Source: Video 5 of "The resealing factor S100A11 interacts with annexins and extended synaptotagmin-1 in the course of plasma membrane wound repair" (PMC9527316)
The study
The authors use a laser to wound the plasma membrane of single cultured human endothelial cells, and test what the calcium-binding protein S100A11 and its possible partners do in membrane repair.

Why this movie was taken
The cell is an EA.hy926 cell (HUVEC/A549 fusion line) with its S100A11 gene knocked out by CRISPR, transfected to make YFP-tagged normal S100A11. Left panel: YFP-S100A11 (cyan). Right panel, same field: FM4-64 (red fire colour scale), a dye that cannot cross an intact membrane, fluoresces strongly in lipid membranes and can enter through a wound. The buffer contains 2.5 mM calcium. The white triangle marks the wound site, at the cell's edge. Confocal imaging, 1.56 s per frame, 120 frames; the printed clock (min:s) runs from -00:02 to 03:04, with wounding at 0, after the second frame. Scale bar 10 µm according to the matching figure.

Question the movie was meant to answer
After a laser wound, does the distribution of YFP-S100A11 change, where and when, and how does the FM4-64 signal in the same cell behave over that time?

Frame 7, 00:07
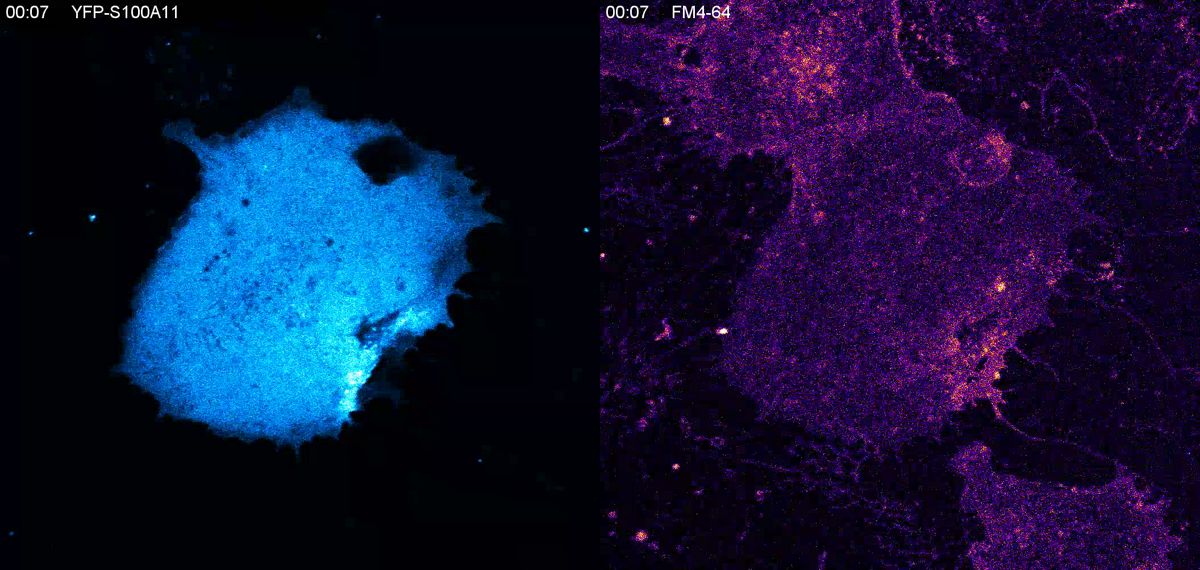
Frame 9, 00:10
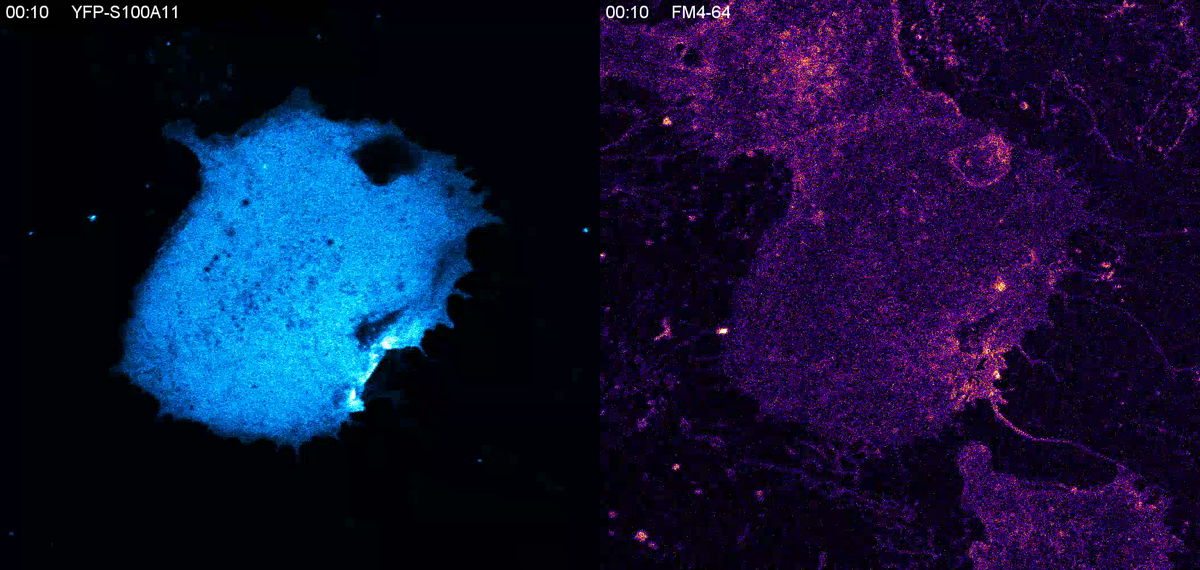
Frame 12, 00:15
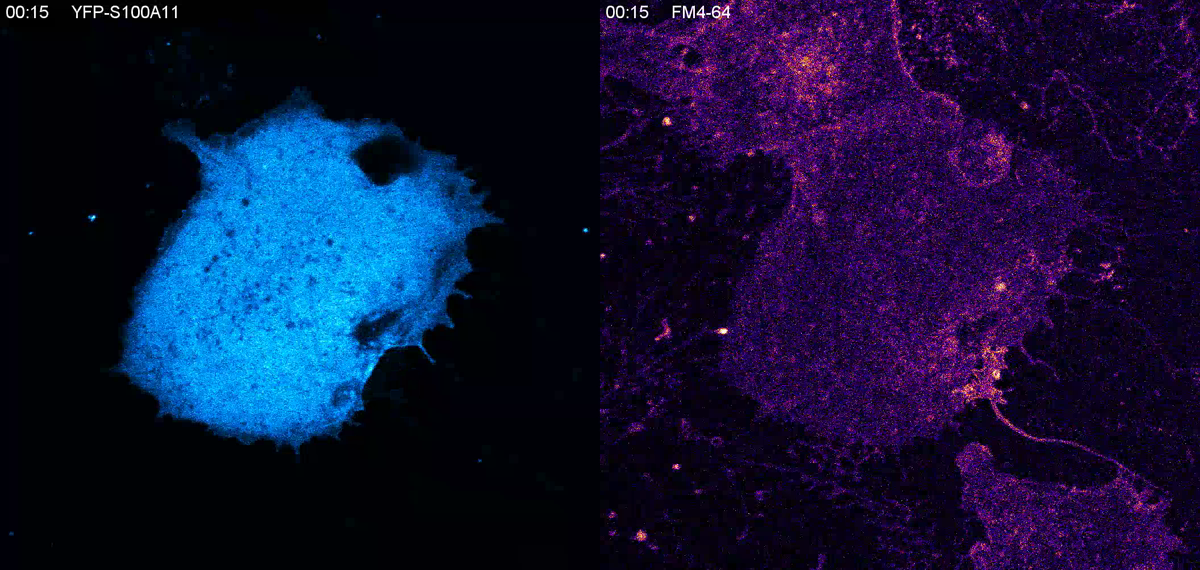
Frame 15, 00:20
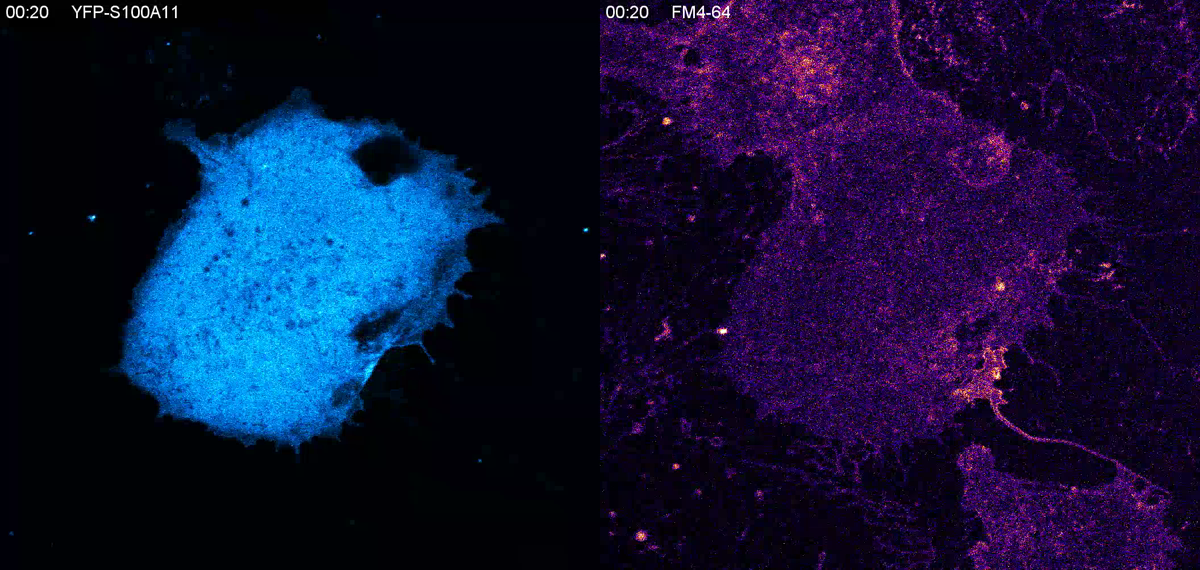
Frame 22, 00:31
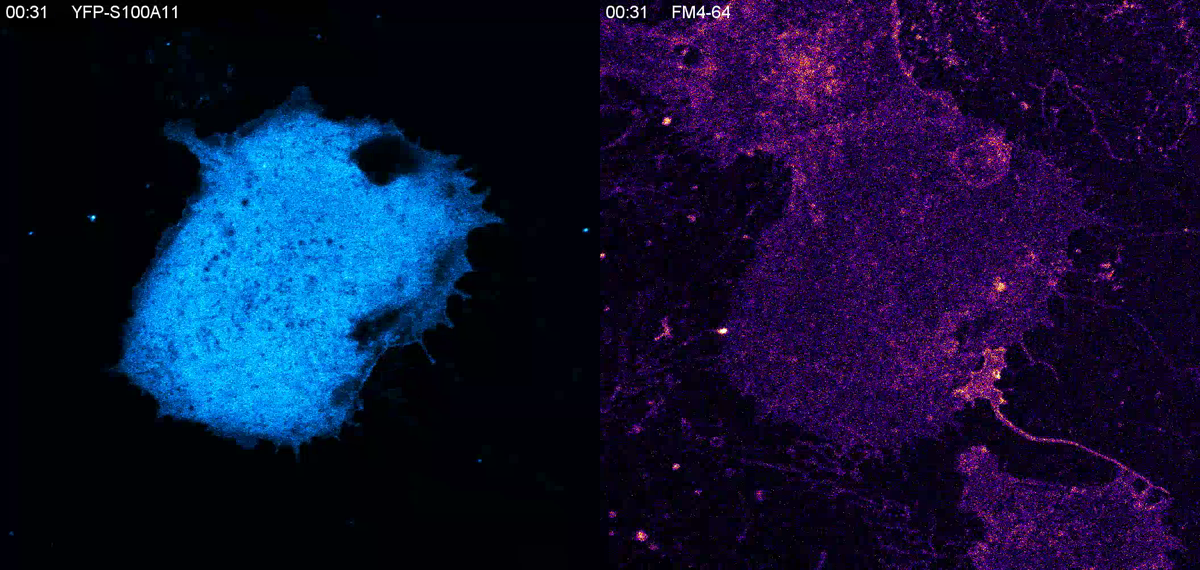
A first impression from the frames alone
FM4-64 front travels quickly out along a fibre connected to the torn margin. Seen: the fibre is barely visible before wounding, brightens first at its base (about 00:07), then progressively outward within roughly 10 s, and later is evenly stained while the cell body does not brighten. Since the bath dye could already reach the outer leaflet, a base-to-tip front suggests entry to the interior or inner leaflet through the wound. Inference: spread over 10 µm or more in about 10 s implies an effective diffusivity of several µm²/s or flow, which may be quicker than simple lateral lipid diffusion.

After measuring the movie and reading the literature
Dye spreads along fibre from torn cell edge
In one laser-wounded cell, a membrane dye signal filled a 30-micrometre fibre attached to the torn-off edge, moving outward from its base over about 20 seconds, while a nearby fibre on the resealed side brightened only slightly and briefly.

The mechanism is untested here: no dye wash-out, soluble tracer or lipid-asymmetry reporter exists, and the event was seen in one fibre of one cell.

What is seen is solid. The laser left a patch of lamella outside the line where S100A11 gathered. A fine fibre, already faintly stained, runs 30.6 µm from that patch to the lower neighbour. After wounding it fills outward. A quarter of the final signal arrives at 5.5 s at 2 µm, 8.6 s at 10 µm and 16 s at 20 µm (rank correlation over the fibre 0.94). Beyond 20 µm, where it meets the neighbour, half-rise times lose their order. By about frame 40 it is evenly bright, about five to seven times its start.

A second fibre of the same cell rose briefly from 6.5 to 11.1 and returned to 6.5; the target rose from 4.1 to 25.7 and stayed up. Cell body, neighbour and background did not rise. Focus, drift and display are unlikely.

The kinetics are mixed. The whole profile fits diffusion close to the noise, with zero drift under closed or modest tails, and drift alone is twice as bad. Simple threshold tracking, however, fits a linear advance slightly better at two of three levels. The effective coefficient is 7.4-16.5 µm²/s, mostly 8-14. The claim that this beats lipid diffusion is not established: the only value found, 2-3 µm²/s, is for another dye in a model membrane (abstract opening).

The simplest account is that the fibre stayed joined to the unsealed patch and dye spread along its inner leaflet. Faint YFP-S100A11 on the fibre in Figure 2A suggests it belongs to the wounded cell. In unsealed Video 1, 6 of 6 fibres brightened, but only 2 of 6 in strict base-middle-tip order. No other movie opened has a fibre on a torn remnant (0 of 5).

Calcium-driven lipid scrambling is a serious rival, since it raises FM4-64 binding from outside in T cells (PMC6345885). Spread over the cell was faster with calcium than with EGTA, in one cell each with unmatched wounds. An ambiguous EGTA fibre still rose slowly. This movie cannot separate the two.

The source paper pictures the fibre in Figure 2A, but the passages and legends read do not describe its filling. The finding is real but modest: an expected behaviour of the dye in a structure left outside the seal.

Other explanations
1. Calcium-triggered lipid scrambling (about 0.28): calcium spreads along the unsealed fibre and its outer leaflet binds more bath FM4-64. For: PMC6345885 shows a dramatic, reversible rise of FM4-64 surface binding on ionomycin in Jurkat T cells; cell-wide spread is faster with calcium than with EGTA, e.g. 25-30 µm by frames 7-10: 31.8 -> 43.2 (Video 1) against 35.1 -> 33.8 (Video 2), and Figure 1B shows a faster early rise with calcium in knockout cells. The second fibre's transient rise would also fit brief calcium. Against: my comparison is 1 cell against 1 with unmatched wounds; an ambiguous EGTA fibre still rose slowly. Not excluded.
2. Membrane flow or pulling into the fibre (about 0.08): the linear threshold fit is for it; zero fitted drift and an unchanged profile are against it. Sub-resolution thickening is invisible.
3. Transport through an open lumen with trapping on its inner membrane, as the sole route (about 0.07): similar kinetics; needs a soluble tracer.
4. Focus, drift, bleaching or display (about 0.02): other structures do not follow.

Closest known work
Nearest paper opened besides the source: PMC6345885 (passages): FM4-64 surface binding rises on calcium/TMEM16F activation in Jurkat cells. Same dye and a possible mechanism; no wound, fibre or spatial front.
PMC9527316 (source, passages and Figures 1-2): same cell, fibre pictured, filling not described or measured in what was read.
PMC4704007 (not opened, abstract opening): DiD D about 2-3 µm²/s in supported bilayers; model membrane, other dye.
PMC3393724 (not opened, abstract opening): 1D diffusion fit in olfactory cilia; soluble dye, no wound.
PMC1779769 (not opened, abstract opening): FM1-43 entering neurons through channels; different route.
Left as new: only the measured filling of one fibre from an unsealed remnant. Ten title/abstract searches found no report of it, which is weak evidence of absence.

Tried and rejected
Simultaneous brightening: rejected by arrival order over the first 20 µm (beyond that the order is lost). Pure flow: rejected by the whole-profile fit, although threshold fits lean linear, so some flow is not excluded. Focus or drift: rejected by controls. YFP along the fibre in the video: unusable, static compression blocks. Threshold exponent: inconclusive (0.77-1.13). Transfer into the lower neighbour: no rise seen (40 -> 36; under the fibre end 43 -> 42).

